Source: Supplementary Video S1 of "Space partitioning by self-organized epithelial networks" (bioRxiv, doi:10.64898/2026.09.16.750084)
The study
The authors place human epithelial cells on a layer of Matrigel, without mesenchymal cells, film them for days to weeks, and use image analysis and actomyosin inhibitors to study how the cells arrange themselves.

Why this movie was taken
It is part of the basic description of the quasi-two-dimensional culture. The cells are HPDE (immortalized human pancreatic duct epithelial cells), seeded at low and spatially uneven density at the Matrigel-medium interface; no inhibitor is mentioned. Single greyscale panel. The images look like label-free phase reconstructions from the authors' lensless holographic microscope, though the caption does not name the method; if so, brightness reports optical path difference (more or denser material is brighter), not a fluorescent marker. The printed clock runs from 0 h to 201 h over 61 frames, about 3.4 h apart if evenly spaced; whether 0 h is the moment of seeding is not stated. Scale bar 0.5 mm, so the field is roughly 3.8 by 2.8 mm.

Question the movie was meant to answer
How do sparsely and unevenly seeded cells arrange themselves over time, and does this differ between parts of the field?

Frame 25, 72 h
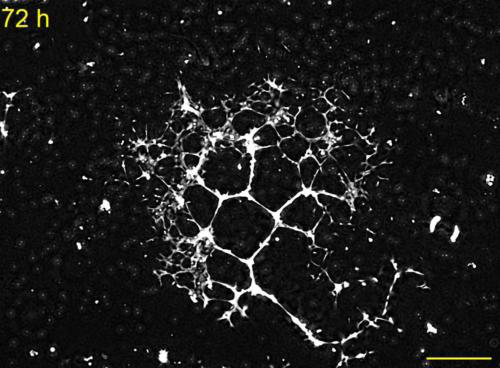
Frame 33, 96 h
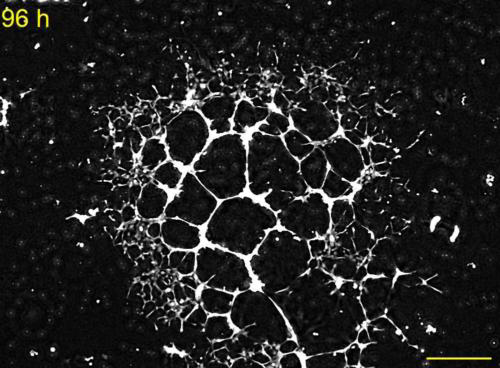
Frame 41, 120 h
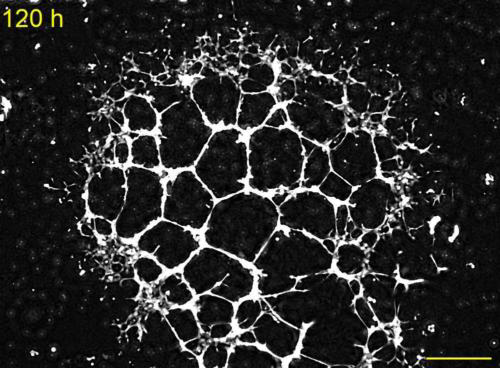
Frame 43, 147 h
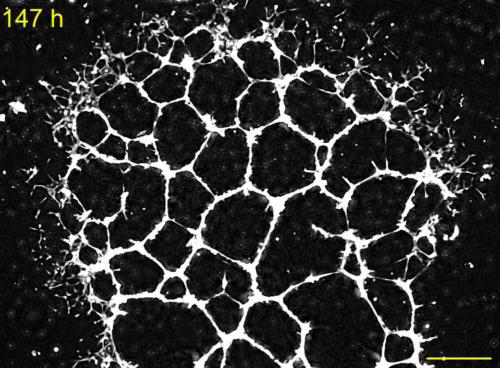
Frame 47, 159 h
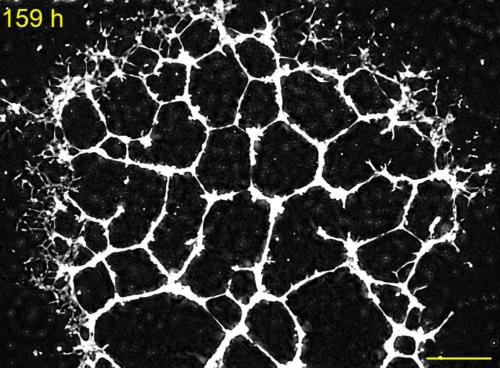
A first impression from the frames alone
Interior junctions stay pinned for days while cords around them are gained, lost and rerouted. By eye, in the fixed close-up window, these three junctions stay within roughly 0.1 mm of the same gel position from about 66-96 h to 165-201 h, judged against stationary debris. Over the same period cell cover rises severalfold, neighbouring loops merge and several attached cords disappear. In a foam or a free tensile network, vertices should slide to rebalance whenever an edge is lost. Here the edges mostly turn over between fixed anchor points. Inference: long-lived integrin adhesions, locally compacted or deposited matrix, or cells sunk into the gel hold the nodes. Coarsening would then be set by edge survival more than by vertex motion. The notes mention nodes barely moving during single breaks, but not this persistence over several days.

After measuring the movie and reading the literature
Some old network junctions stay put for days
In one film of epithelial cords maturing on gel, two of the three junctions picked out stay within about a tenth of a millimetre for days while nearby cords come and go, but most junctions cannot be followed that long and nothing measured shows that the steady ones are fixed to the gel.

These pancreatic duct cells build a net of cords that thickens from the centre outward. The first reader saw three junctions round a central opening hold still for days while cords came and went, and proposed anchoring to the gel.

What could not be settled comes first. The decisive test, whether junctions drift along the net pull of their cords, is inconclusive in this movie: results change with smoothing, and a backward control equals the forward one. Adhesion, matrix and depth were not imaged.

Part of the observation is real. Debris shows no stage drift. Two of the three sites, upper left and the foot of the upper vertical cord, stay within about 50-80 um from 96 h to about 200 h, while cover rises fivefold. The clock skips from 123 to 147 h, so identity is not followed throughout. The third, lower left, stops being a junction when its cord breaks at 150-153 h. Junction maps persist above chance (98 against 174 um over 54 h), so selection by eye is not the whole story. Yet only 14 of 61 interior junctions could be followed for 54 h, 11 of them within 100 um.

Are junctions special? Over 12 h they are steadier than mid-cords (2-7% against 11-29% more than 60 um off any later cord), but by 54 h the two are nearly equal (33% and 36%).

I examined one cord break. At the lower-left end the thick arms were already almost in line, so a free tense network predicts little shift. At the other end the junction moved about 70 um away from the lost cord by 168 h, then dissolved into a straightening cord. The move was delayed, and a small loop collapsed nearby, so this single case is suggestive only.

In control network S8, junctions drift along their pull, less tightly than in the tension simulation (cosine 0.36 against 0.74), though backward controls are also positive. S1 junctions move about half as far in 24 h as those of S2 or S8. That favours greater drag in S1, but age, density and pixel size differ.

The paper reports slowing, falling force imbalance and cord turnover without tracking junctions. Persistent matrix reorganisation under endothelial networks is known. My reading, an inference, is slow and nearly balanced junctions with gel drag, plus some selection. Special anchoring is neither shown nor excluded. Gel beads and cutting thick cords would decide.

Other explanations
1. Special anchoring at nodes by adhesion, compacted or deposited matrix, or sinking (first reader). For: 2 of 3 named sites hold about 100 h, S1 is slower than S2 and S8, nodes outlast mid-cords over 12 h. Against: the node advantage has nearly gone by 54 h, 1 of the 2 ends of the one break examined shifted, and only 14 of 61 nodes were followed for 54 h. The node-cord comparison is also biased in favour of nodes, which have three arms nearby. Untested: adhesion, matrix, depth. About 0.2.

2. General drag or compacted matrix under all cords. For: low mobility of both nodes and cords. Not separable from the preferred explanation without beads or z images; contributor, about 0.4 (not exclusive).

3. Selection of the steadiest sites and counting successive junctions as one. For: lower-left changes identity, 24 h gap, neighbours merge or dissolve. Against: persistence beats shifted maps (98 against 174 um over 147-201 h), so selection is not the whole story. Contributor, about 0.6 (not exclusive).

4. Stage drift or registration to the network: excluded by debris.

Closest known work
Nearest opened: the source preprint 10.64898/2026.09.16.750084. Same movie; reports slowing, force balance and cord turnover. Left over as new: only the positions of individual junctions over days in this one field.

PMC6327038 (opened, keyword passages): endothelial networks on Matrigel and fibrous gels; permanent matrix reorganisation, fibronectin at network nodes on fibres, network form stable while matrix beads keep moving. Same: stable network on deforming matrix, a plausible cause of persistent nodes. Differs: endothelial, about 24 h, no persistence through cord loss.

PMC4299504 (opened, keyword passages): kidney duct branch points retract while some have not moved over 1.2 days. Same: moving and still epithelial branch points. Differs: a tree in an organ explant.

PMC11767722 (abstract only): month-long imaging of HUVEC lumen networks with node-edge extraction; not opened, so it may already contain related measurements.

Ten searches (37 and others listed there) returned no title or opening reporting multi-day junction pinning in epithelial networks on gel; open papers only.

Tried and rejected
- Automatic following of named junctions: dropouts in bushy cords (lower left matched in 24 of 39 frames), so grids and close-ups were read too.
- '140 um slide' of the lower junction: withdrawn; it was the nearest cord point. The tracked junction moved about 70 um before it was lost.
- Pull-versus-drift in S1: changes with smoothing, radius and frame gap; not used as proof either way.
- First S2 run used a 10 px bar instead of 26 px; its micrometre values in a check are void (cosines unaffected), displacements redone in a check.
- Closed-mesh counts depend on thin cords crossing threshold; not used for loop merging.
- Displacement after every cord loss was not measured systematically; only one break was examined.
- S3, S4, S5 and S7 not opened.

